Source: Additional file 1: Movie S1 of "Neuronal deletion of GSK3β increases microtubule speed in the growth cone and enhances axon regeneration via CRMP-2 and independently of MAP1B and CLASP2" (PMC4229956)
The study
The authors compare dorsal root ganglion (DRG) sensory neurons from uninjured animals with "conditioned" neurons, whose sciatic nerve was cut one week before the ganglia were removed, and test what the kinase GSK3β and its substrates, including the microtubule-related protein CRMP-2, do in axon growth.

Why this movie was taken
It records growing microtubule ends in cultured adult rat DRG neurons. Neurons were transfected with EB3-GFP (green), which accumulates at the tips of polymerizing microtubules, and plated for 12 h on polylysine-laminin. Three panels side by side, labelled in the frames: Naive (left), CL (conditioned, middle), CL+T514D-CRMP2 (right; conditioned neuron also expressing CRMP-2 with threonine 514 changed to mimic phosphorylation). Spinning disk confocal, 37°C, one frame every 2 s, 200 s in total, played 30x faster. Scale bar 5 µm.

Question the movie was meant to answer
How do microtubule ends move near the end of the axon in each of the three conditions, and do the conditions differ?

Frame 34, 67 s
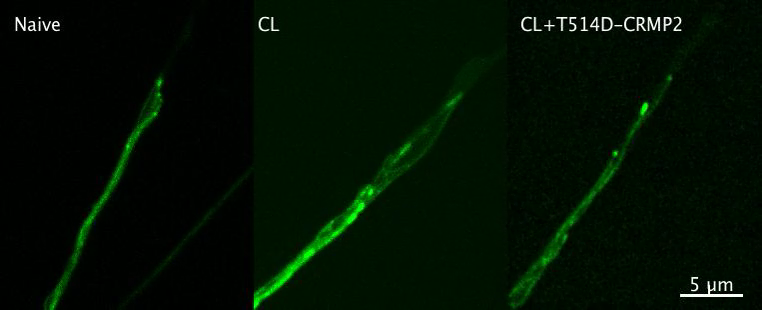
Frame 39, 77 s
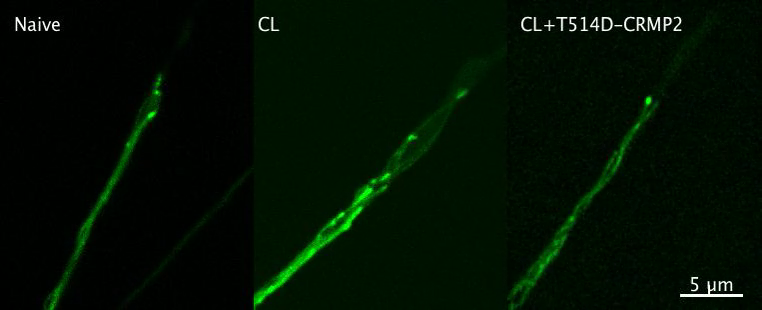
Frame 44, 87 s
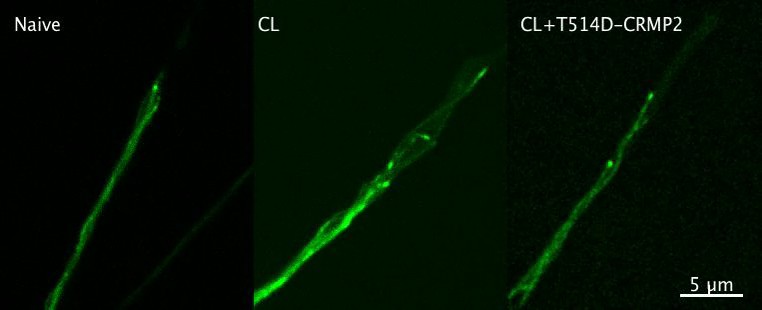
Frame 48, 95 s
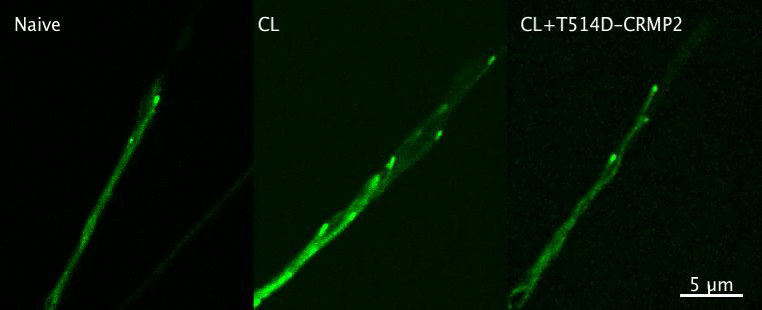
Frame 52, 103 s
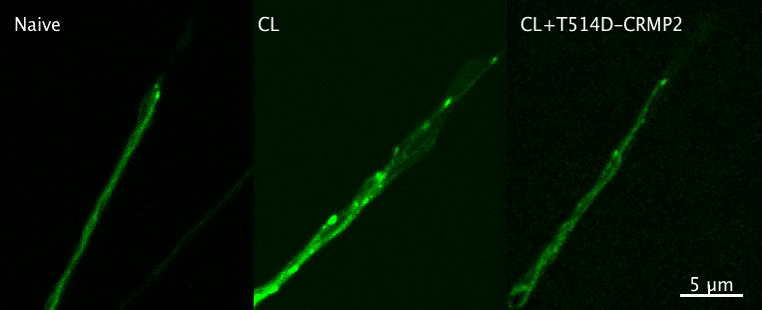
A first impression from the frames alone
A microtubule end hooks sideways across the axon while the opposite strand kinks outward. Seen: an end on one strand becomes hook-shaped at 77-79 s and then lies as an arc across the gap at 85-91 s. The opposite strand is kinked at the facing site with a spot at the bend. By 95-97 s the arc is gone and a bright spot moves forward along that opposite strand. Established knowledge: a growing microtubule can bend and push when its end is obstructed. Inference: an end may have switched tracks, or pushed against the opposite strand or cortex. The spot at the kink is already there while the arc is visible, so at least two ends or one bent filament are needed, and the kink seems to begin before full contact, which weakens simple pushing.

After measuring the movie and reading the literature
A growing microtubule end briefly crosses the axon
In one conditioned axon (one event) a growing microtubule end stalled, bent and grew sideways about 1 µm towards the other side, while a separate growing end was already at a moving kink there, so the sideways end did not start that kink.

What cannot be tested comes first: with EB3 alone, one plane and 2 s steps, neither contact nor filament identity nor force can be shown, and the event was seen once in one axon.

The first reader saw something real. In the conditioned axon of Movie S1 a growing end on the left strand slips back about 0.5 µm after 71 s, is hooked by 79 s, and until 89 s its comet travels sideways 0.87 µm at about 5.2 µm/min, close to the paper's mean for conditioned neurons of about 6.5 µm/min. It meets the opposite side in projection at 89 s, its brightness retreats at 91 s, and by 93 s the gap is as dark as before.

The interpretation needs pruning. The opposite side bends outward at 79-81 s, when the arc tip is still 1.1 µm away. A spot can be followed at the bend from 81 to 99 s; the bend advances with it and outlasts the arc. The arc therefore did not start the kink. A second growing end carrying or following its own bulge is the simplest reading, but that is inference: the bend begins one frame before the spot is detected, and bends of similar height also occur without a spot.

Track switching is weakened, not excluded. In its favour, the far spot brightens almost five-fold and accelerates from about 3 to 8.5 µm/min just as the arc vanishes. I tested how unusual that is: 3 of 58 dim spots brightened at least four-fold in 2 s, and 6% of 209 chains were as fast. But the other two brightening steps belong to a corner spot on the same edge with no bright arc reaching it. Together with the early far spot and missing bridge, I put independent ends at 70% and a switch at about 20%.

Sideways ends are not special to this axon. Movie S3 has EB3 bars lying across the GSK3β(+/-) growth cone, Movie S8 has transverse ends and Movie S4 a lasting loop on the shaft. The full sequence was found in 0 of 5 other movies; two of these do not resolve single ends.

The source paper measures speed, density and distance to the tip; the text passages and figures opened do not describe this, although some stills show curved microtubules. In DRG growth cones a minority of comets is already known to run sideways or backward, and cortical guidance back into bundles is an established idea. This is one clear example of a known behaviour.

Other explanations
1) Track switch: the crossing end joins the right strand and becomes the forward spot (about 20%). For: timing, position, brightness and speed in frames 45-49, both uncommon. Against: a spot is there from frame 41; the arc's brightest part retreats in frame 46; no bridge at shaft level in frames 47-50; similar brightening occurs without an arc. A switched end should leave a shaft across the gap unless it snapped onto a strand.
2) The arc pushes the opposite strand out (under 5%). Against: the kink rises in frames 40-41 before contact, moves with its own spot and persists after the arc.
3) A pre-existing buckled loop with no growing end (about 5%). For: backward slip and hook. Against: a compact comet then advances 0.87 µm at ordinary speed. Buckling may start the event.
4) Filaments at different depths: compatible with the best explanation, not tested, because there is one plane and no lattice label.
5) Kink caused by the cell edge or axon narrowing rather than by any end (possible, not separable here): kinks of 4 px or more also occur without a spot.
6) Splice or compression artefact (under 2%): no duplicates, smooth over at least 8 frames.

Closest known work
Nearest: PMC6056669 (opened, passages). YFP-EB3 in mouse DRG growth cones; 82-88% of comets run forward, small percentages backward or at an angle to the midline (its Figure S7). Same: sideways comets in DRG growth cones are a known minority. Left as new: only the frame-by-frame form of one event (backward slip, hook, crossing) in a conditioned axon.
PMC9320987 (opened, passages) and PMC5090033 (opened, passages): spectraplakins guide growing ends along the cortex into parallel bundles, loss gives curled, criss-crossing microtubules; the review proposes cortical removal of off-track microtubules (unpublished there). Differs: fly mutants or concept.
PMC7394546 (opened, passages): growing ends turn in fly neuron cell bodies; kinesin-2 guides them along adjacent microtubules. Closest to a track switch, in another compartment and animal.
PMC9635824 and PMC12876149: abstract openings only.

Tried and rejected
Pushing as the cause of the kink: rejected on timing. Splice or duplicate frames: rejected. Conditioning-specific event: not supported. Detections of elongated comets more than 45° off the local axis (recovered the arc at frames 40, 43, 44, 45): this movie naive 1/200, CL 8/523, CL+T514D 3/493; Movie S3 WT 25/468, (+/-) 144/787; Movie S8 control 1/289, WT-CRMP2 6/228, T514A 8/324, T514D 0/147. These are per-frame detections, not events, one cell per condition, inflated in fan-shaped growth cones, so no comparison of conditions is claimed. Using the sudden brightening as proof of a handover: rejected, because 2 of the 3 such steps occurred without a bright arc; these two are the same spot, so they are not fully independent. A claim that the kink is unique: rejected (25 of 100 frames reach 4 px; some are edge-detection noise). First edge fit failed; threshold-36 heights for frames 40-41 are distorted by edge gaps and not used.

